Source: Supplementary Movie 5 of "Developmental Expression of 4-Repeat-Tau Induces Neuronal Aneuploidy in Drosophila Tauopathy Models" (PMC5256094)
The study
The authors express human Tau isoforms (3-repeat or 4-repeat) in flies at different stages of life and examine adult phenotypes and cell division in neuronal progenitors, using fixed tissue and live imaging.

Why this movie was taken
It is the control, without Tau, for a matching movie of cells expressing human 4-repeat Tau (2N4R). It shows a ganglion mother cell in a dissected third-instar larval brain, genotype Elav>UAS-CNN:GFP; Histone:RFP. Green is centrosomin (CNN) tagged with GFP, which marks centrosomes; red is histone tagged with RFP, which marks DNA. Neighbouring cells are also in view. Single panel, inverted confocal microscope, 49 frames. The printed clock runs from 0.00 to 15.84 min, so frames are about 0.33 min (20 s) apart. Scale bar (yellow) 5 µm.

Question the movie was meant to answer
Where are the centrosomes, and how do they move relative to the DNA, while a control cell goes through mitosis?

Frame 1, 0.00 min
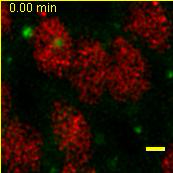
A ganglion mother cell is the small progenitor born when a larval neuroblast divides asymmetrically, and it normally divides once more to give two neurons or glia. For that division, its two centrosomes recruit pericentriolar material, move to opposite sides of the nucleus and organise the spindle that separates the chromosomes. Centrosomin is a scaffold of that material, so CNN:GFP reports both where the centrosomes are and how much they have matured; Histone:RFP reports how the chromatin is packed. This Tau-free cell sets the baseline for the matching cell carrying human Tau, a microtubule-binding protein that could disturb centrosome movement.

The cell whose nucleus is flanked by two CNN foci is probably in late G2 or early prophase. Its histone still fills a broad, grainy nuclear territory, with no separate chromosomes or metaphase plate. Yet the foci are already about 9 µm apart, a large one just outside the nucleus and a weaker one overlying the chromatin, so the centrosomes have duplicated and separated, assuming both belong to this cell. The weaker focus may hold less CNN or simply lie out of focus, above or below the nucleus. Neighbouring nuclei look interphase-like, and the few CNN foci among them are mostly small and dim, as expected before mitotic maturation.

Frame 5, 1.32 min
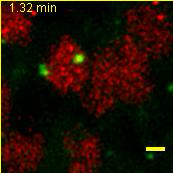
The cell still looks to be in prophase, with its two centrosomes settling toward opposite sides of the nucleus. Their spacing rises from about 9 to 10 µm in the first 20 s, then holds between 10 and 10.5 µm. The line joining them also turns by nearly 40° as the outer centrosome shifts around the nuclear margin and its partner moves from over the chromatin toward the opposite edge. The whole tissue is drifting, so only these relative positions are informative. In other cells, kinesin-5 and dynein acting on centrosomal microtubules drive such movements; here those forces are inferred, and some of the turn could be the nucleus rolling.

The formerly weak CNN focus does not just catch up with its partner but becomes the brighter of the two, while the outer one barely changes. Because most of the rise came within 20 s, it probably moved into focus rather than loading that much centrosomin, which favours the earlier out-of-focus explanation. Both centrosomes therefore carry substantial centrosomin, but whether they are equally mature cannot be told from one slice. Histone stays grainy and fills the nucleus, with no clear sign of individual chromosomes or alignment.

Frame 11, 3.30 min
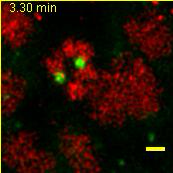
The cell appears to pass from prophase into prometaphase, as its chromosomes condense and the two centrosomes move into the space the nucleus occupied. Histone turns from fine grain into coarser clumps from about 2 min. By 2.97 min the chromatin forms a ring or horseshoe around a histone-poor hollow, while neighbouring nuclei stay evenly grainy. One centrosome now lies within that hollow and the other near its open side, which suggests that the nuclear envelope has opened, although no marker shows it directly. In other cells, astral microtubules entering at this stage push and capture chromosomes, often leaving them in a ring around the young spindle.

The centrosomes first reach about 11 µm apart, ease to 9.5 µm, drop to about 4 µm within one 20 s frame, then recover to 6.5 µm. Inward pulling after envelope breakdown could contribute, but so abrupt a drop, with one CNN focus briefly dimming, probably also reflects the spindle axis tilting out of the focal plane. No metaphase plate has formed.

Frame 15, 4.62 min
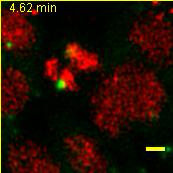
The cell remains in prometaphase, compacting its chromosomes while its two centrosomes swing around them. The ring of chromatin draws in around a smaller hollow by 3.96 min, then resolves within 20 s into a few dense clumps, a broad one on one side and two smaller ones near the persistently bright centrosome. With only eight chromosomes in a diploid fly cell, each clump could hold just a few. Their separation is not anaphase: no metaphase plate came first, and they are irregular. Microtubule attachment and motor forces are probably gathering them.

Centrosome spacing grows steadily from about 7 to 10.5 µm by 3.96 min. This recovery supports spindle tilt, perhaps with a transient inward pull, as the cause of the earlier drop. Then the line joining the centrosomes turns by about 45° in 40 s, mostly in the second 20 s, as the two shift in opposite directions around the chromatin; by 4.62 min the chromatin clumps have not turned with them. This is probably the young spindle reorienting relative to the chromosomes, through astral pulling or uneven chromosome attachment. One CNN focus fades to a diffuse haze over chromatin as it travels. Because its partner stays bright, that centrosome has more likely swung out of the focal plane than shed its centrosomin, so its last position and the spacing of about 9 µm are approximate.

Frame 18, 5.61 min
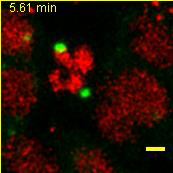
The cell is still in prometaphase, but it now has a clear bipolar arrangement, with its chromosomes lying between two widely separated poles. The faded centrosome regains full CNN brightness within 20 s, supporting the view that it had left focus rather than lost centrosomin. The poles are about 13 µm apart at 4.95 min, reach nearly 15 µm at 5.28 min and ease to about 13.5 µm. Outward sliding of spindle microtubules probably contributes, along with the spindle swinging into the focal plane. The axis continues the turn it had begun, by another 30° in the first 20 s and about 15° more by 5.61 min. At 4.95 min the chromatin still lies as it did before the turn, so the poles have moved around the chromosomes and the chromatin now stretches across the spindle rather than along it.

The chromosomes regroup into a two-lobed mass and a U-shaped cluster, joined by thinner chromatin, with clumps close to both poles by 5.61 min. Some chromosomes are probably still held mainly by one pole, awaiting attachment to the other. With no plate yet and no cleanly parting sets, this is incomplete congression rather than anaphase. The spindle checkpoint would normally delay anaphase here, though no marker reports it.

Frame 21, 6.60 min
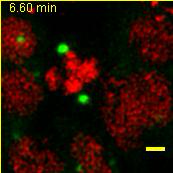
The cell is still in prometaphase, with its chromosomes only partly gathered toward the spindle's equator. The chromatin between the poles consolidates into a lobed mass. One large lobe and a separate cluster on the opposite flank both lie near mid-spindle, while a narrow clump still reaches one centrosome. At the other pole, a chromatin-free gap opens after 5.94 min, as expected if chromosomes there are gaining opposing attachments or being pushed poleward less strongly than away; kinetochores are unlabelled, so this is a guess. The chromatin that joined the flanking cluster to the rest disappears from view, through regrouping or by leaving the focal plane. This is sideways separation across the spindle, not anaphase.

Both centrosomes keep strong CNN signal, so the poles appear mature and stable. Their spacing dips from 13.5 to about 12.5 µm, then recovers to about 14 µm, while the axis swings by about 15° and partly returns. That rocking probably reflects fluctuating astral pulling, with some tilt, rather than sustained spindle elongation.

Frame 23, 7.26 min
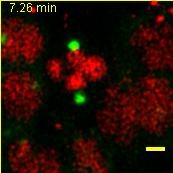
The cell is still in prometaphase, with chromosome congression incomplete and partly reversible. At 6.93 min the chromatin gathers into a broader mass near mid-spindle, with clear gaps before both poles. By 7.26 min one clump again reaches a centrosome, and a dense lobe lies closer to the other. Chromosomes still changing their attachments could swing poleward like this, as poleward pulling competes with outward pushing by spindle microtubules. A changing optical slice could also contribute, since the clump by the first pole looks fainter and grainier. The flanking cluster stays level with mid-spindle and is not carried to either pole, so neither a metaphase plate nor anaphase is evident.

Both centrosomes keep strong CNN signal. Their spacing rises from about 14 to 16 µm and returns to 14 µm, so the spindle has not elongated lastingly. Its axis turns about 15° in one direction over both intervals, probably through unequal astral pulling, although tissue rotation could add to it.

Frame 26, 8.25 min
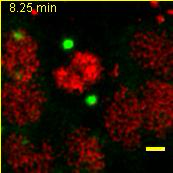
The cell makes its clearest progress in congression so far and is now in late prometaphase, nearing metaphase. The clump that had reached one centrosome draws back, and by 7.92 min both poles face chromatin-free gaps. By 8.25 min the flanking cluster has joined the lobe beside it, and the chromatin forms a notched, U-shaped band lying roughly across the spindle axis. Gain of opposing attachments, aided by outward pushing on chromosome arms, would produce this, though a change of optical slice could exaggerate the joining. The band is still too thick and lobed for a tight metaphase plate. A small histone body beyond its end could be a stray chromosome or part of a neighbouring nucleus.

Both centrosomes keep strong CNN signal. Their spacing dips from 14 to about 12 µm, then reaches 16 µm by 7.92 min and holds there. The axis swings about 20° in the first 20 s, partly reverses, then turns again, so the spindle is still rocking even as its chromosomes become better centred.

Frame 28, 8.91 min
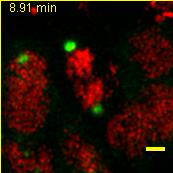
The cell has probably entered anaphase, with the chromatin dividing along the spindle axis into two sets that move toward opposite poles. The band that lay across the spindle becomes a lobed mass stretched from pole to pole by 8.58 min, and by 8.91 min there are two dense masses about 8 to 9 µm apart, each beside a centrosome and joined only by thinner chromatin. The distance from each pole to the middle of its chromatin falls from about 8 to 5 µm while the poles themselves part by only 2 µm, so poleward chromosome movement (anaphase A) contributes most here. Cohesin cleavage, followed by kinetochore microtubules shortening, would produce this, though neither is labelled. If so, the band at 8.25 min was effectively the metaphase array, loosely aligned; chromatin had already lain mostly across the spindle, with gaps before both poles, at 6.93 min, so that array may have been forming for longer. A return of chromosomes to the poles, as happened earlier, remains possible until the sets stay apart.

Centrosome spacing rises steadily from about 16 to 18 µm while the axis stays nearly fixed, unlike the earlier rocking, which fits the start of anaphase spindle elongation. One centrosome dims, but its partner stays bright, so it is more likely leaving focus than shedding centrosomin. Thin chromatin between the sets could be trailing arms.

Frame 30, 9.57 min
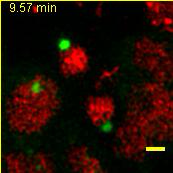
The cell is now clearly in anaphase. Its two chromosome sets keep moving apart, and by 9.24 min they are separated by a chromatin-free gap, so the earlier concern about chromosomes merely returning to the poles can be dropped. Spindle elongation (anaphase B) dominates: the sets go from about 8.6 to 14.5 µm apart and the centrosomes from 18 to 24 µm, while each set stays roughly 5 µm behind its pole. Midzone microtubule sliding and astral pulling probably drive this. Elongation slows slightly in the second 20 s, along a nearly fixed axis.

Both sets become compact and similar in size, as expected for a ganglion mother cell's fairly equal division, although these lengths are large for that cell type, so the scale or identity deserves caution. One CNN focus stays bright while the other dims and partly recovers, probably through focus. A thin histone strand lies beside the midzone, detached from both sets by 9.57 min; it could be a lagging chromosome or a neighbour's chromatin.

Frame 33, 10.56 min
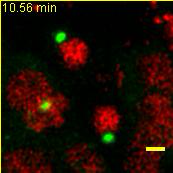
The cell is in late anaphase, probably approaching telophase, as spindle elongation runs down. Its centrosomes move from about 24 to 27 µm apart in the first 20 s, then reach only about 28.5 and 29 µm, and the two chromosome sets slow in parallel, from about 14.5 to 19 µm. Each set stays roughly 5 µm behind its pole, so its kinetochore microtubules are probably no longer shortening much; slowing midzone sliding would explain the rest. The 29 µm span is implausibly long for a ganglion mother cell, so proportions are safer than absolute lengths.

The sets become rounded and stay similar in size, but neither has clearly decondensed. Cytokinesis cannot be judged without a membrane or midzone marker. The dimmed centrosome regains full CNN signal, supporting loss of focus rather than centrosomin shedding, and both poles remain strongly loaded. The detached histone body keeps changing shape, well off the spindle axis and joining neither set, so a neighbour's chromatin now seems likelier than a lagging chromosome.

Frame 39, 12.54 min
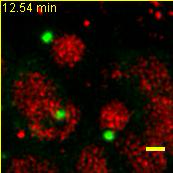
The cell is passing into telophase: its spindle has almost stopped elongating, and its two chromosome sets are rounding up and beginning to decondense into daughter nuclei. Each set swells by just under 10% across, while its dense histone signal becomes dimmer and grainier, more like the interphase neighbours, which do not dim. Loss of mitotic phosphorylation and nuclear envelope re-formation probably drive this, though neither is labelled.

The centrosomes gain only about 1 µm, reaching roughly 30 µm apart by 11.55 min, then plateau. Their axis turns by less than 10°. One centrosome moves about 1 µm farther from its chromatin, leaving a narrow gap, perhaps as kinetochore attachments are lost; the other stays close to its set. Both still carry strong CNN. The one that stays close dims at 12.21 min but recovers within 20 s, so lasting disassembly of mitotic pericentriolar material is not yet visible. Cytokinesis remains unseen.

A neighbour's CNN focus is now nearly as bright as the dividing cell's poles, about twice its signal at 8.25 min, and the histone beside it develops a hollow from 12.21 min. It could be maturing its centrosome for mitosis, or coming into focus, with the slice crossing a nucleolus or a gap between nuclei. Interphase neuroblasts also keep one active centrosome (PMC7433902), so one bright focus alone does not show mitosis.

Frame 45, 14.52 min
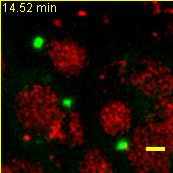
The cell is in late telophase: its two daughter nuclei are re-forming while the centrosomes move away from them. The chromosome sets stay about 20 to 21 µm apart, so spindle elongation is no longer carrying them apart. The centrosomes nevertheless spread from about 30 to 35 µm, steadily after 12.87 min, as each ends roughly 2 µm farther from its nucleus. The one that had stayed close also shifts around its nucleus by about 30°. Loss of kinetochore attachments, with astral microtubules pulling toward the cortex, could explain this, though some nuclear rolling is possible.

Both nuclei widen by about another 10%, with more open, grainy histone, consistent with continued decondensation. Both centrosomes keep strong CNN, so mitotic pericentriolar material has not visibly disassembled, even though chromatin is already leaving its mitotic state.

In the neighbour, the hollow breaks into clumps, then two elongated chromatin masses separated by a slit, as the CNN focus moves off the chromatin. The chromatin there becomes clearly coarser than in the grainy nucleus beside it. Together with the bright CNN this modestly favours mitotic entry over a nucleolus, but no second pole is identifiable and a changing slice remains possible.

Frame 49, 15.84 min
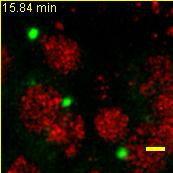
The cell ends the movie in late telophase, with its daughter nuclei re-forming and moving apart again after a pause. The two nuclei separate from about 20 to 22.5 µm and the centrosomes from about 35 to 39.5 µm, quickest before 15.18 min. Roughly half of the centrosome spread follows the nuclei; the rest comes from each centrosome edging a little farther from its nucleus. Daughter-cell spreading after cytokinesis, with astral pulling toward the cortex, could drive both, but neither cortex nor furrow is labelled.

Both nuclei change little in size, with evenly grainy histone, so decondensation is nearly complete in appearance. CNN stays strong at both centrosomes, so any shedding of mitotic pericentriolar material comes later than this movie shows.

In the neighbour, the split chromatin masses stay lumpy beside the bright CNN focus until 15.51 min, then merge at 15.84 min into coarse chromatin, without forming a visible spindle. This gives no further support to mitotic entry, and a slice shifting through adjoining nuclei could explain it, but the coarse chromatin and bright centrosome mean early mitosis is not excluded.

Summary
Two mature centrosomes organise a bipolar spindle that gathers the chromosomes across its middle, then separates them into two similar sets. In prophase (0–2 min), the centrosomes already lie about 9–11 µm apart around a grainy nucleus. From 2–3.3 min the chromatin condenses into a ring and a centrosome enters its hollow, suggesting nuclear envelope opening. A prometaphase of about 5 min follows. Between 3.96 and 4.95 min the centrosomes swing about 75° around the chromosomes, which then lie across the spindle. The poles separate to about 12–16 µm and the axis rocks, while chromosomes gather, swing back toward the poles and regather. Anaphase probably begins by 8.6–8.9 min, first mainly as the chromosomes approach their poles, and is clear by 9.24 min, when a chromatin-free gap parts the sets. The spindle then elongates quickly and slows, with centrosomes 29 µm apart at 10.56 min. In telophase, daughter chromatin swells and becomes grainy while the centrosomes spread to 39 µm. Microtubule motors and astral pulling probably drive these movements, but neither microtubules nor the cell cortex is labelled.

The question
The movie answers this clearly from about 5 min onward, but only partly before. Both centrosomes start beside or over the nucleus (0.00 min). They come within 4 µm once, at 2.97 min, and recover; tilt probably explains part of this. At 4.62 min one is nearly lost from focus. From 4.95 min they stay at opposite poles, never less than 12 µm apart, with the chromatin between them. At 10.56 min each leads its own chromosome set by about 5 µm, along a nearly fixed axis; by 15.84 min each sits 8–9 µm from its nucleus's centre. One control cell in one optical plane cannot show normal variation or any effect of Tau. The lengths seem too large: neuroblasts, the largest of these cells, are 10–15 µm across (PMC9249821), and the control ganglion mother cell in the paper's Movie 1 has a spindle of only about 5–6 µm by its own bar. Proportions and times are therefore safer than lengths.

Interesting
1. The centrosomes move away from the re-forming nuclei (10.56–15.84 min), by more than nuclear swelling explains. Chromosome release plus cortical pulling could cause this. I am confident of the movement, not the cause. Imaging microtubules and cortex in 3D, with dynein reduced, would test it.

2. CNN stays strong at both centrosomes while chromatin decondenses, so centrosome disassembly may lag behind nuclear re-formation. I am fairly confident of the persistence; CNN expressed through UAS, or a saturated display, could exaggerate it or hide differences between the two. Endogenously tagged CNN and γ-tubulin, followed into interphase, would test it.

3. Anaphase starts from a loose chromosome band, without a tight plate. Chromatin had lain mostly across the spindle from about 6.3 min, turning with it as the axis rocked, although clumps still reached a pole at 7.26 min. A tight plate may be unnecessary once kinetochores are attached, or one may have been missed in this slice. My confidence is low to moderate. Z-stacks with kinetochore, Mad2 and cyclin B reporters would show whether the checkpoint was satisfied.

